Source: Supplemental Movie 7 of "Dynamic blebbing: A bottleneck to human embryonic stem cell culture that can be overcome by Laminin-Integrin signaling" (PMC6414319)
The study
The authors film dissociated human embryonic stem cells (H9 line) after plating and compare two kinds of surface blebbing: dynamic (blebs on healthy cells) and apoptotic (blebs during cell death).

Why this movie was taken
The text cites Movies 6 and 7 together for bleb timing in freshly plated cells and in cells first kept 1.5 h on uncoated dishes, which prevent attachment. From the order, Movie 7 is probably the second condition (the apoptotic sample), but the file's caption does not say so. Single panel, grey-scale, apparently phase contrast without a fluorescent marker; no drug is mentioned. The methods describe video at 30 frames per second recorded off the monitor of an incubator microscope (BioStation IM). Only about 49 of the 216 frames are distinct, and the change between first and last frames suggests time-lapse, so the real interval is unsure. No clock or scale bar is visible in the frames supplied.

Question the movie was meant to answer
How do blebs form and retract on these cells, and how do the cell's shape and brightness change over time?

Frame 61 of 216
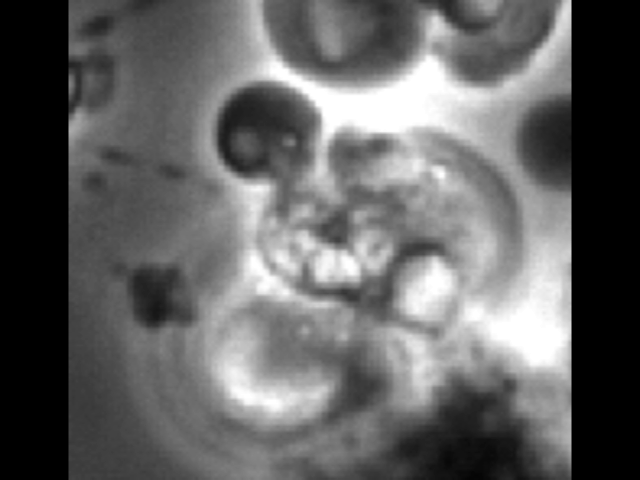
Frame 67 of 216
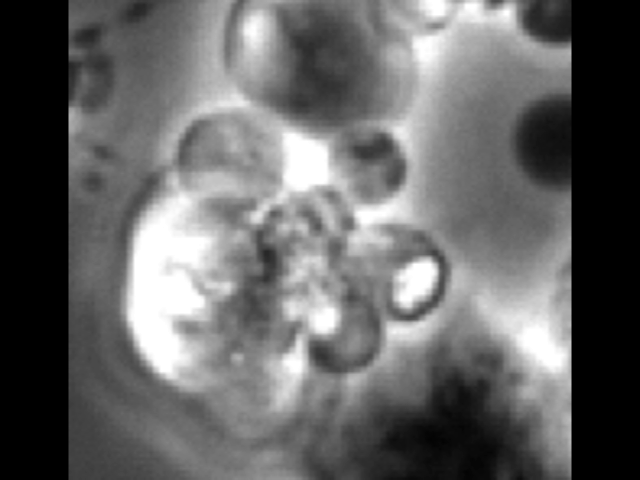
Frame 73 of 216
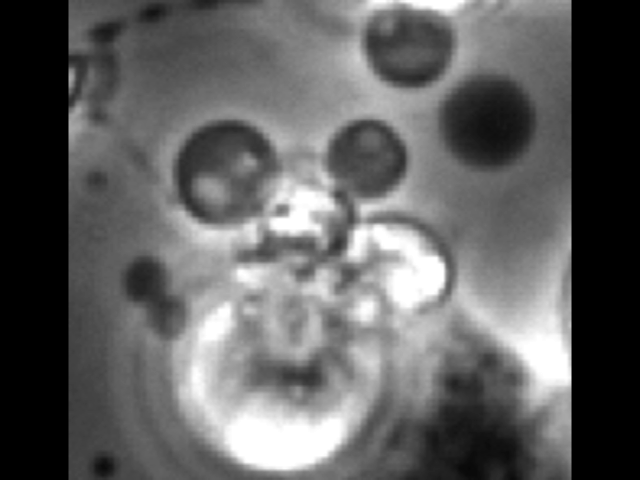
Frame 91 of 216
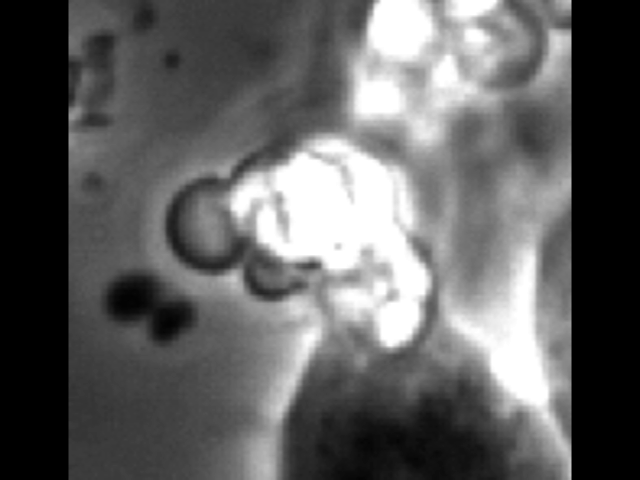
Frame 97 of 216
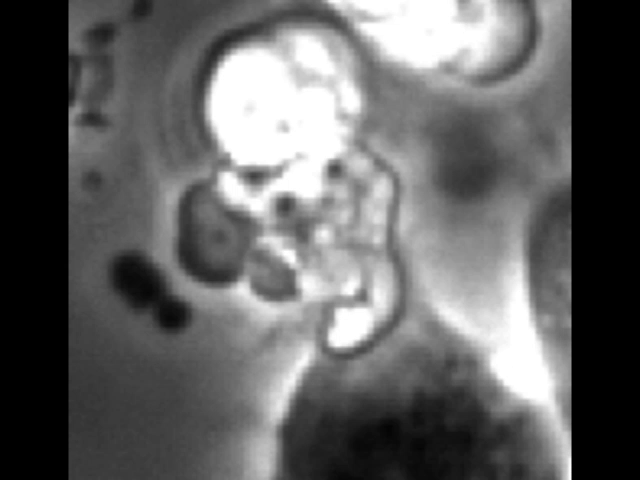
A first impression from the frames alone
One very refractile inclusion can be followed almost continuously, linking the core before and after the identity gap. Frames: a compact bright body lies on this flank at 61-67, stays inside the bright-filled lobe at 73-91, and occupies the lobe or lower end at 97-121 with mostly small steps. The large flank sphere also appears on both sides of frame 91. Together they suggest that the core is the same cell throughout, which the summary left insecure. Inference: such a durable, dense inclusion in a changing cell could be condensed nuclear material, a packed organelle mass or a thick bleb. The compact bright oval at 55 may be its precursor, but that link is weaker.

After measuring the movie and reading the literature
A bright spot bridges one unclear movie gap
In one blebbing human stem cell, a bright lobe can be followed through the confusing moment of the movie, so the cell there is probably the same one, but the images are too sparse and overexposed to show that the spot is a single lasting object or what it is made of.

What cannot be shown comes first. Whether the bright body is one lasting object needs images between those supplied, and what it is needs a nuclear or organelle label or unclipped phase values. None exists. The one identity test that could be run on correlation height came out against: the body's match beat all control patches at 1 of 10 steps.

The movie contains only 36 separate images, each held for six frames, so the claimed track from 61 to 121 is eleven images of one cell. A rotating template search agrees with it in location at 6 of 10 steps, fails at 3 and is 21 pixels off at 1.

The agreement is concentrated where it matters. At 79 and 85 a compact bright end sits in a dark-rimmed lobe; at 91 the lobe remains at the lower right of a burned-out mass and keeps its own bright centre; at 97-109 it forms the core's lower tip. All five steps land within 0-6 pixels. With the flank sphere seen at 85, 91 and 97, this makes a change of cell unlikely. Against it, the step at 91-97 is 53 pixels, more than the body's length, the position at 91 was chosen by eye, and two other spheres vanish or move at the same time.

Outside that window the body is a pale round bleb at 61, an oval in a dark bleb at 67, a crescent at 73, and has no compact centre at 121. The oval at 55 is about 130 pixels away, with other patches nearer. Similar bright patches lie elsewhere on the core.

Other movies cut both ways. Movie 6 matches a crop of Movie 4's field (0.93-0.95), whose clock gives about 72 s per image. If Movie 7 was taken similarly (inferred; its own match failed), a bleb could form and retract between images, since mean retraction is 22 or 64 s. In Movie 6 one bright body appears and almost vanishes within successive images. In Movie 4 one persists in 10 of 10 images, about 11 min, in a cell with dark dynamic blebs. A bright body therefore need not mean a condensed nucleus.

The nearest paper is the source itself (PMC6414319): it reports bright apoptotic blebs and shows bright bodies in Fig 1H, and fragmented nuclei in fixed cells. Figs 5-7 and most supplemental figures were not opened.

Conclusion: moderate support for one cell's identity across one gap; no evidence for a particular durable inclusion or its composition. An ordinary result.

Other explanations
Identity rivals:
(1) Successive bright blebs or bleb ends at one site. For: Movie 7 probably has about 70 s between images (Movie 6 looks like a crop of Movie 4's recording, clock about 72 s per round; transfer to Movie 7 is inferred and direct matching of Movie 7 failed), against mean retraction of 22 s (dynamic) and 64 s (apoptotic); in Movie 6 a bright body appears between 85 and 91 (0 to 1475 px at level >=235) and falls to 29 px by 97. Against: continuing lobe outline at 79-109, and Movie 4's lasting body. About 35% for 79-109; more likely than not over 61-121.
(2) A different cell replaces the core at 91. For: the largest image change of the movie (mean difference 40) and a new bright mass at the top. Against: lobe and sphere continuity. About 20%.
(3) Display artefact: saturation sharpens and merges patches but does not create them, since dark membrane rims follow them.
Nature rivals (all untested):
(4) Condensed nucleus or fragments, about 15%. For: fragmented DAPI-stained nuclei, some lying outward, in fixed apoptotic cells (Figs 3D, 3L, 4H, 4L). Against: an equally bright, lasting body in 1 vigorously blebbing Movie 4 cell with dark blebs from the first round, so brightness alone does not indicate condensation.
(5) Durable vacuole, engulfed body or packed organelles, about 20%.

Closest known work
Nearest, opened: PMC6414319 (source). Same: same cells, bright apoptotic blebs, dark-to-bright sequence, bright bodies visible in Fig 1H. Differs: no inclusion is followed. What is left as new is only a bookkeeping point: one core can probably be followed across frame 91 of Movie 7.
PMC6402687 and PMC8084167 (opened at passages; hESC BioStation classification): dynamic and apoptotic blebbing cells as phase contrast classes; no inclusion tracking in the passages read.
PMC8508646 (opened at passages; review of force and nuclear collapse in apoptosis): nuclear blebs/bubbles; nothing on phase-bright bodies found.
PMC10329692 (not opened, abstract only): blebbing and nuclear condensation tracked in stressed neuronal cells.
PMC3206950 (not opened, abstract only): large cytoplasmic blebs trapping micronuclei, in a different system.

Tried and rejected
Frame 55 oval as precursor: unsupported (130 px jump, nearer candidates). Correlation height as proof of identity: came out against, above all control patches at only 1 of 10 steps. Brightness or area as a fingerprint: rejected, values clipped and isolated area varies 483-1008 px. Finding Movie 7 in Movie 4's opening rounds: no match (best NCC 0.59-0.69 at inconsistent positions, versus 0.93-0.95 at one position for Movie 6; only 3 of 10 Movie 4 images searched). Registering on a fixed mark at the left edge: unreliable, positions jump, not used, so drift was not measured. First template run gave no output.

